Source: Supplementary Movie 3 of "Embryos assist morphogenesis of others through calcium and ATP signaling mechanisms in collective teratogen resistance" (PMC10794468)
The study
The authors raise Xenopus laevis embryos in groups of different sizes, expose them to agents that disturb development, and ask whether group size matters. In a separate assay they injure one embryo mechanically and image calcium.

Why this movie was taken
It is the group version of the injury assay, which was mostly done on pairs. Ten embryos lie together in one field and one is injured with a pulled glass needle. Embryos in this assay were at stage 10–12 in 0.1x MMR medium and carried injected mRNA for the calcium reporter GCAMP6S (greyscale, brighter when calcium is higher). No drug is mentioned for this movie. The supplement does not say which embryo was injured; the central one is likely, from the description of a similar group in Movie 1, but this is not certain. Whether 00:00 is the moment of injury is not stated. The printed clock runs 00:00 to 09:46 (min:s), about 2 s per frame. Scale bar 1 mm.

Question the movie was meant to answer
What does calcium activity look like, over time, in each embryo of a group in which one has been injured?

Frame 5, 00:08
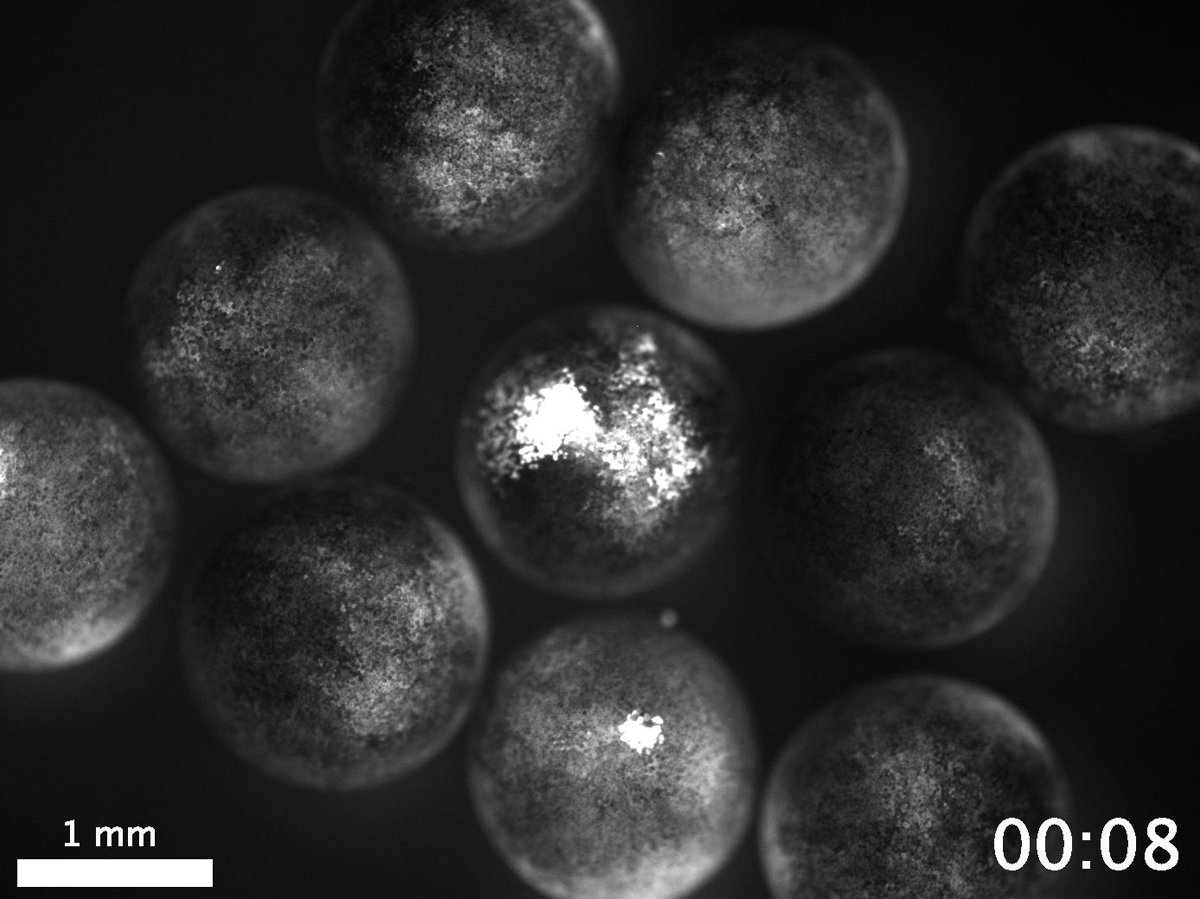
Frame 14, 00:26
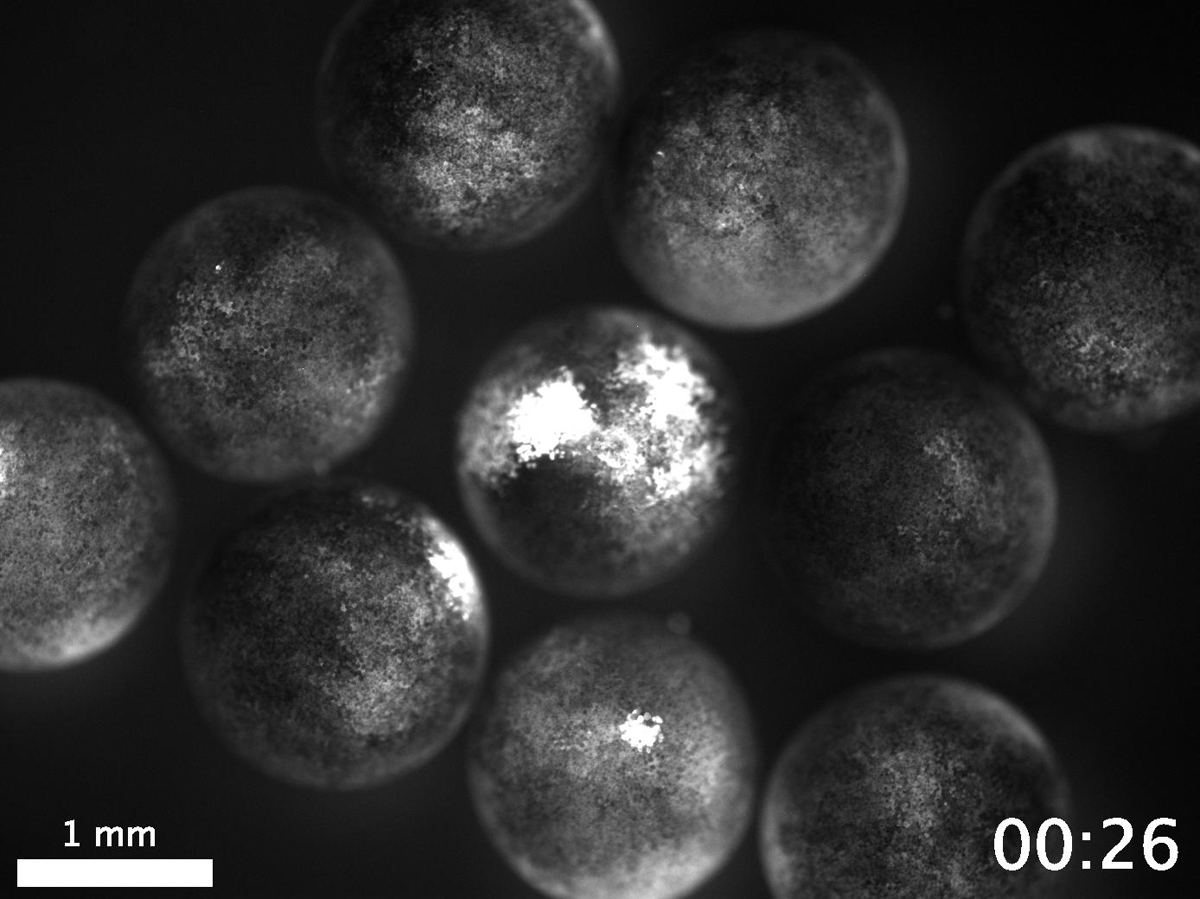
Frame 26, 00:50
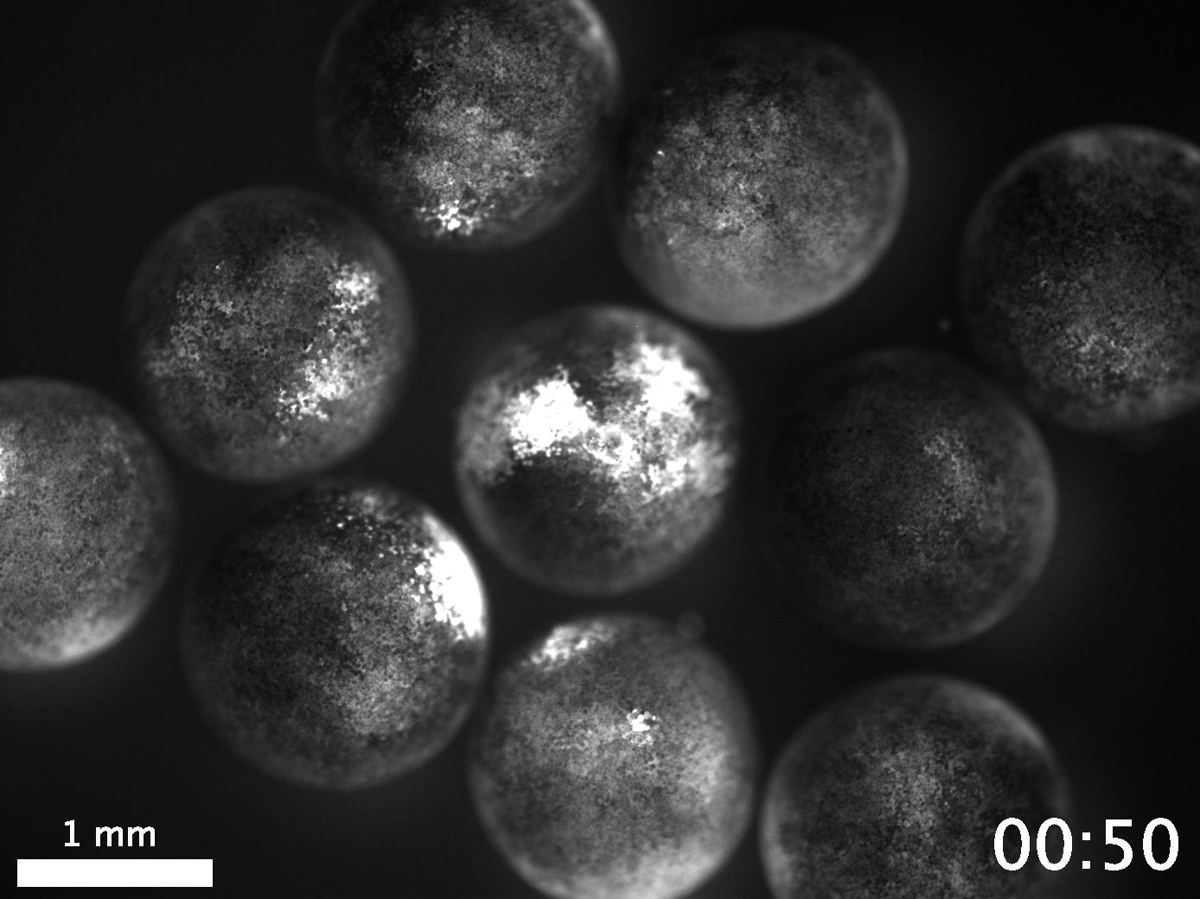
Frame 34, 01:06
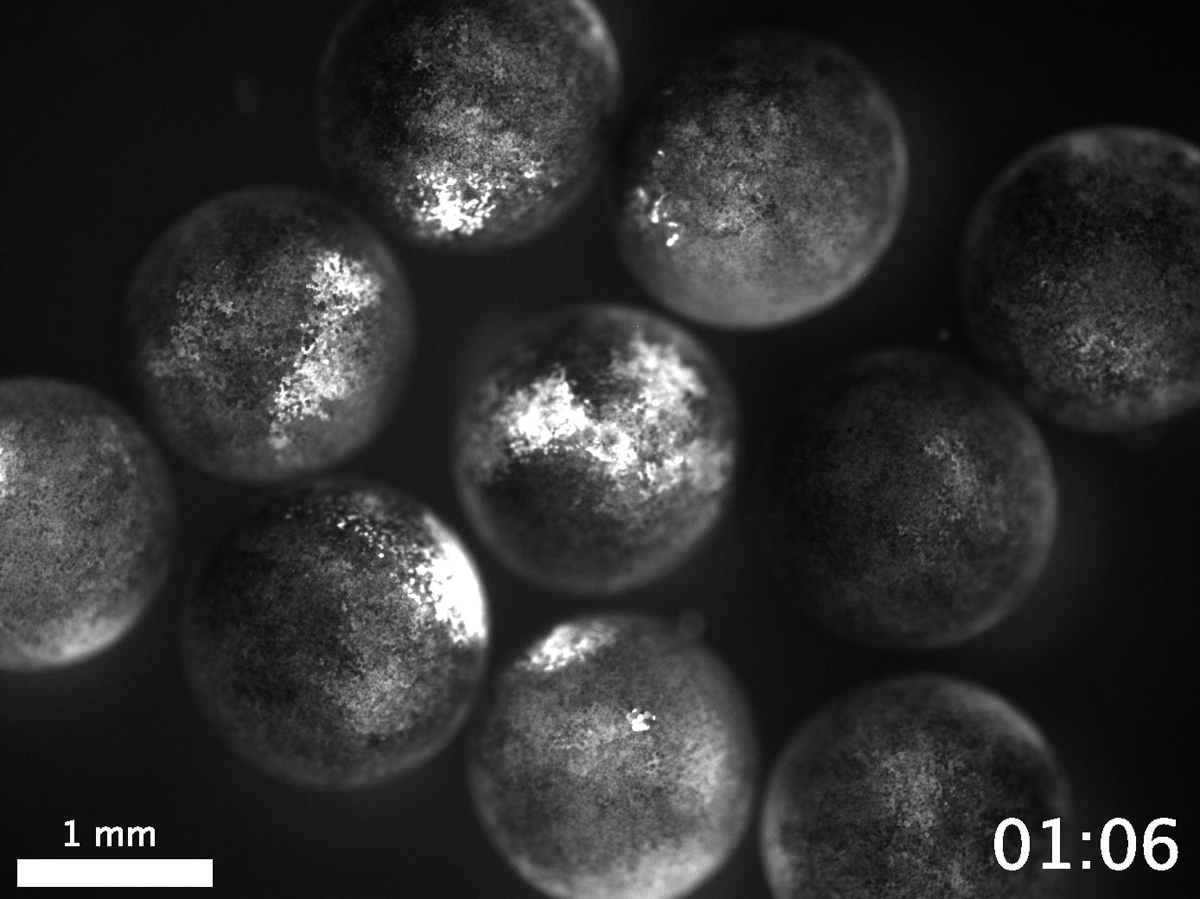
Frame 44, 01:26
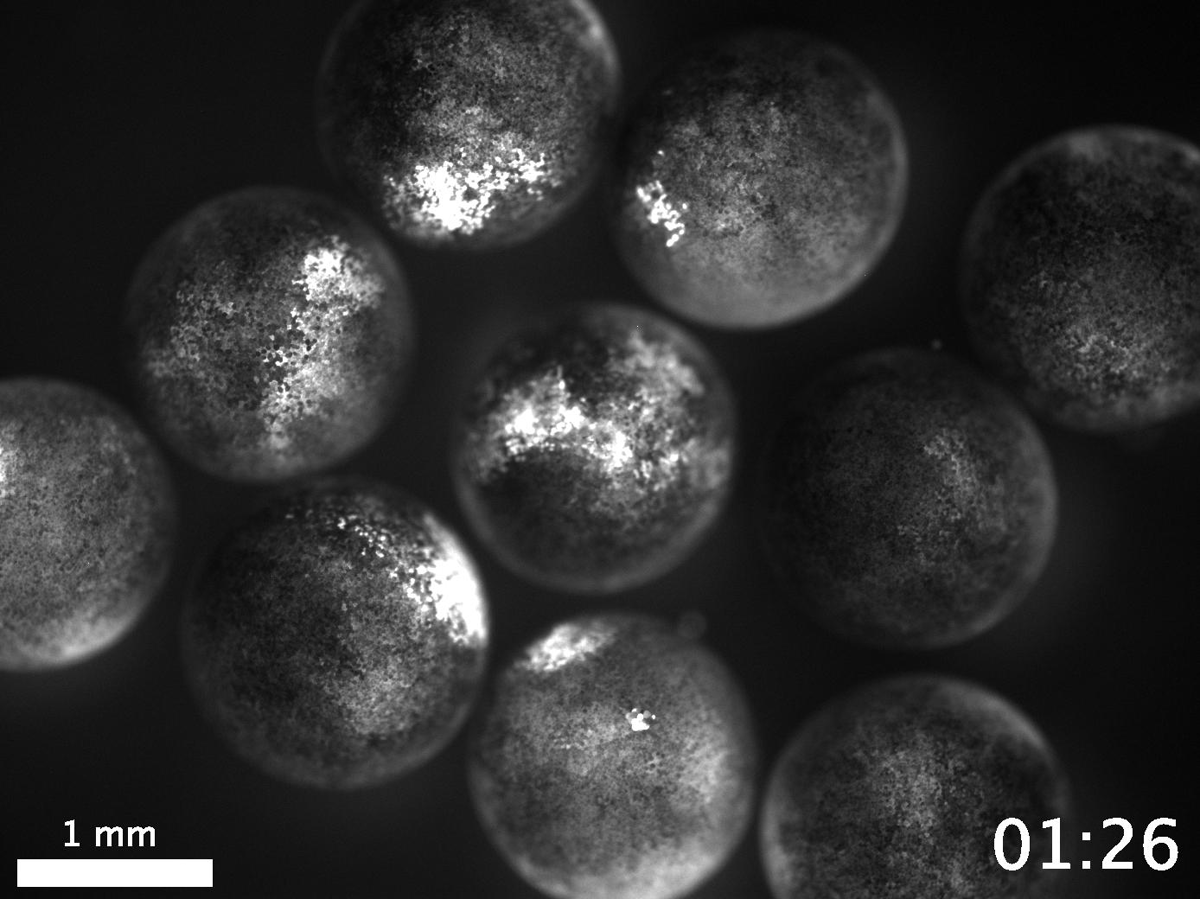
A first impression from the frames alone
Each later neighbour lights up off its point of closest approach to the central embryo, displaced toward the neighbour that responded before it. Seen: the order is lower-left (about 00:15), upper-left (00:20), below (00:30), top (00:42), upper-right (00:46-00:52). The patch in the embryo below starts toward the lower-left embryo's active flank, not straight across from the central embryo. The first top cells lie on the side nearer the upper-left embryo. The upper-right string faces the top embryo and the shared open space, while its flank nearest the centre stays dim. The sequence runs both ways round from the lower-left embryo and dies out before the right one. Inference: each recruited embryo may release signal that helps recruit the next (embryo-to-embryo relay), or signal may pool in the gaps between three embryos. A single central source acting by distance fits poorly.

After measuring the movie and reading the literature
Off-centre source, not relay, best fits neighbours' responses
In one film of ten frog embryos, the five neighbours that lit up around the injured one started off-centre and in sequence, but the places, times and directions fit one source on the injured embryo's left part better than a signal passed from embryo to embryo; why the source is lopsided was not tested.

What is untested comes first. This is one film of one group, no intermediate embryo was silenced and no dye marked the fluid, so the relay is disfavoured rather than excluded, and the cause of the pattern is inferred.

The first reader saw something real. Five of nine neighbours switch on in a fixed order, lower-left, upper-left, below, top, upper-right, from 16 to 52 s, and the order survives 12 of 12 ways of defining onset. In four of four later embryos the first cells lie off the line to the injured embryo's centre, leaning toward the previous responder. The lean is 8-16 degrees in two embryos and 20-38 in the top and upper-right ones. The near right embryo stays silent, although it is also the dimmest.

The relay does not follow. A source on the injured embryo's left part, rather than at its centre, fits the five times to about a second in 12 of 12 definitions; the centre misses by 9-14 s. Five times and four parameters make this weak alone. The direction of the wave inside each neighbour is a separate check: in four of four embryos, at every threshold, it points closer to that source than to the previous responder. It does not always separate the off-centre source from the centre: the centre does better in the upper-left embryo and usually in the lower one. The source position is therefore only roughly known. Required relay speeds exceed the fitted single-source speed in every run, but two of four hops do so narrowly, so speed is supporting evidence only.

Difference images show a possible cause. A faint arc moves out from the left and upper-left of the injured embryo, and a crumb drifts over the lower-left one. The same detector finds no such arc in four right-side and two lower sectors, but many directions have no gap to measure. The arc faces only two of five responders and is 1-3 grey levels, so flow as the carrier stays at about one in three.

The paper reports transfers in the group and draws ATP going straight from injured embryo to neighbour; its supplement plots intensity only. In review the authors acknowledged starts away from the closest point and withdrew geometric claims. Wound chemicals spreading passively or by flow are known elsewhere. What is left as new is this group's measured geometry and the caution that sequence is not relay. A tracer dye at the wound and one silenced intermediate embryo would decide.

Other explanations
A. Embryo-to-embryo relay (~12%). For: offsets lean toward the previous responder in 4 of 4. Against: fronts miss it by 34-62 deg in 4 of 4. The speed needed per hop exceeds the same definition's single-source speed in 12 of 12 runs for each hop, clearly for LL to UL (97-233 um/s) but often narrowly for LL to B (32-45) and UL to T (27-48), with T to UR 36-157. So speed alone argues strongly against one hop, moderately against one, weakly against two, and a relay need not share the source's speed. No perturbation was done.

B. Signal pooling in three-embryo gaps (~25% as modifier). T and UR start beside the open space above-left of C; compatible with an off-centre source.

C. Isotropic release from C's centre (<5%). Times fit poorly in 12 of 12; UR late and R silent despite small gaps. For it: front directions in UL and mostly B.

D. Patchy reporter, receptor or focus hides true first cells (~30% as contributor). UR's C-facing flank is bright at baseline but does not rise; R's flank is dark.

E. Spontaneous flashes (<3%): five ordered onsets with spreading fronts.

F. Shadowing by C's own body of an off-centre source (~30% as contributor for UR and R): geometrically plausible, not tested.

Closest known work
Nearest: PMC10794468 (source; opened). Same movie; neighbours respond, suramin-sensitive, ATP sufficient. Left as new: a measured order, onset offsets and off-centre source in one group, and fronts that do not point to the previous responder.
PMC12516192 (opened, passages): wounded-Xenopus lysate, via ATP/UTP and P2Y2, contracts epithelia, including non-wounded embryos. Same sender-receiver logic; differs: perfusion, contraction, no group map.
PMC10918254 (opened, passages): undamped wound calcium waves within Xenopus gastrulae; differs: passages read do not address passage between embryos.
PMC5640625 (opened, passages): distal astrocyte calcium waves follow passive ATP diffusion, preserved when intervening cells are scraped away; different system, and it has the control lacking here.
PMC9586480 (opened, passages): plant wound calcium waves by diffusion and bulk flow; different organism.
No follow-up on between-embryo wave geometry found in openly licensed papers.

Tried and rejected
Isotropic source at C's centre (times, 12 of 12 runs) and at the bright C patch. Relay by hop speed: weaker than first thought once onset definition varied. Pure diffusion: squared-distance coefficient ~30x textbook ATP diffusion (inference; injury time and threshold unknown). Arc, same detector all round C: scores of 2-3.2 in at least two of five frames in sectors 120-140 deg, also reaching 2 or more at 150-170 in some frames; at most 1.1 in the four measurable right-side sectors and 0.7 in the two lower ones; 90-110 deg at most 1.1. Sector 190 also reached 2.0, possibly the crumb. Many sectors have no gap and are unmeasured, so one-sidedness is only partly shown. Arc circle fits failed at frames 4 and 5, unstable at 8. Crumb tracking first locked onto C, redone in a check. Front test first crashed, completed in a check. Movie 2 front direction unstable.

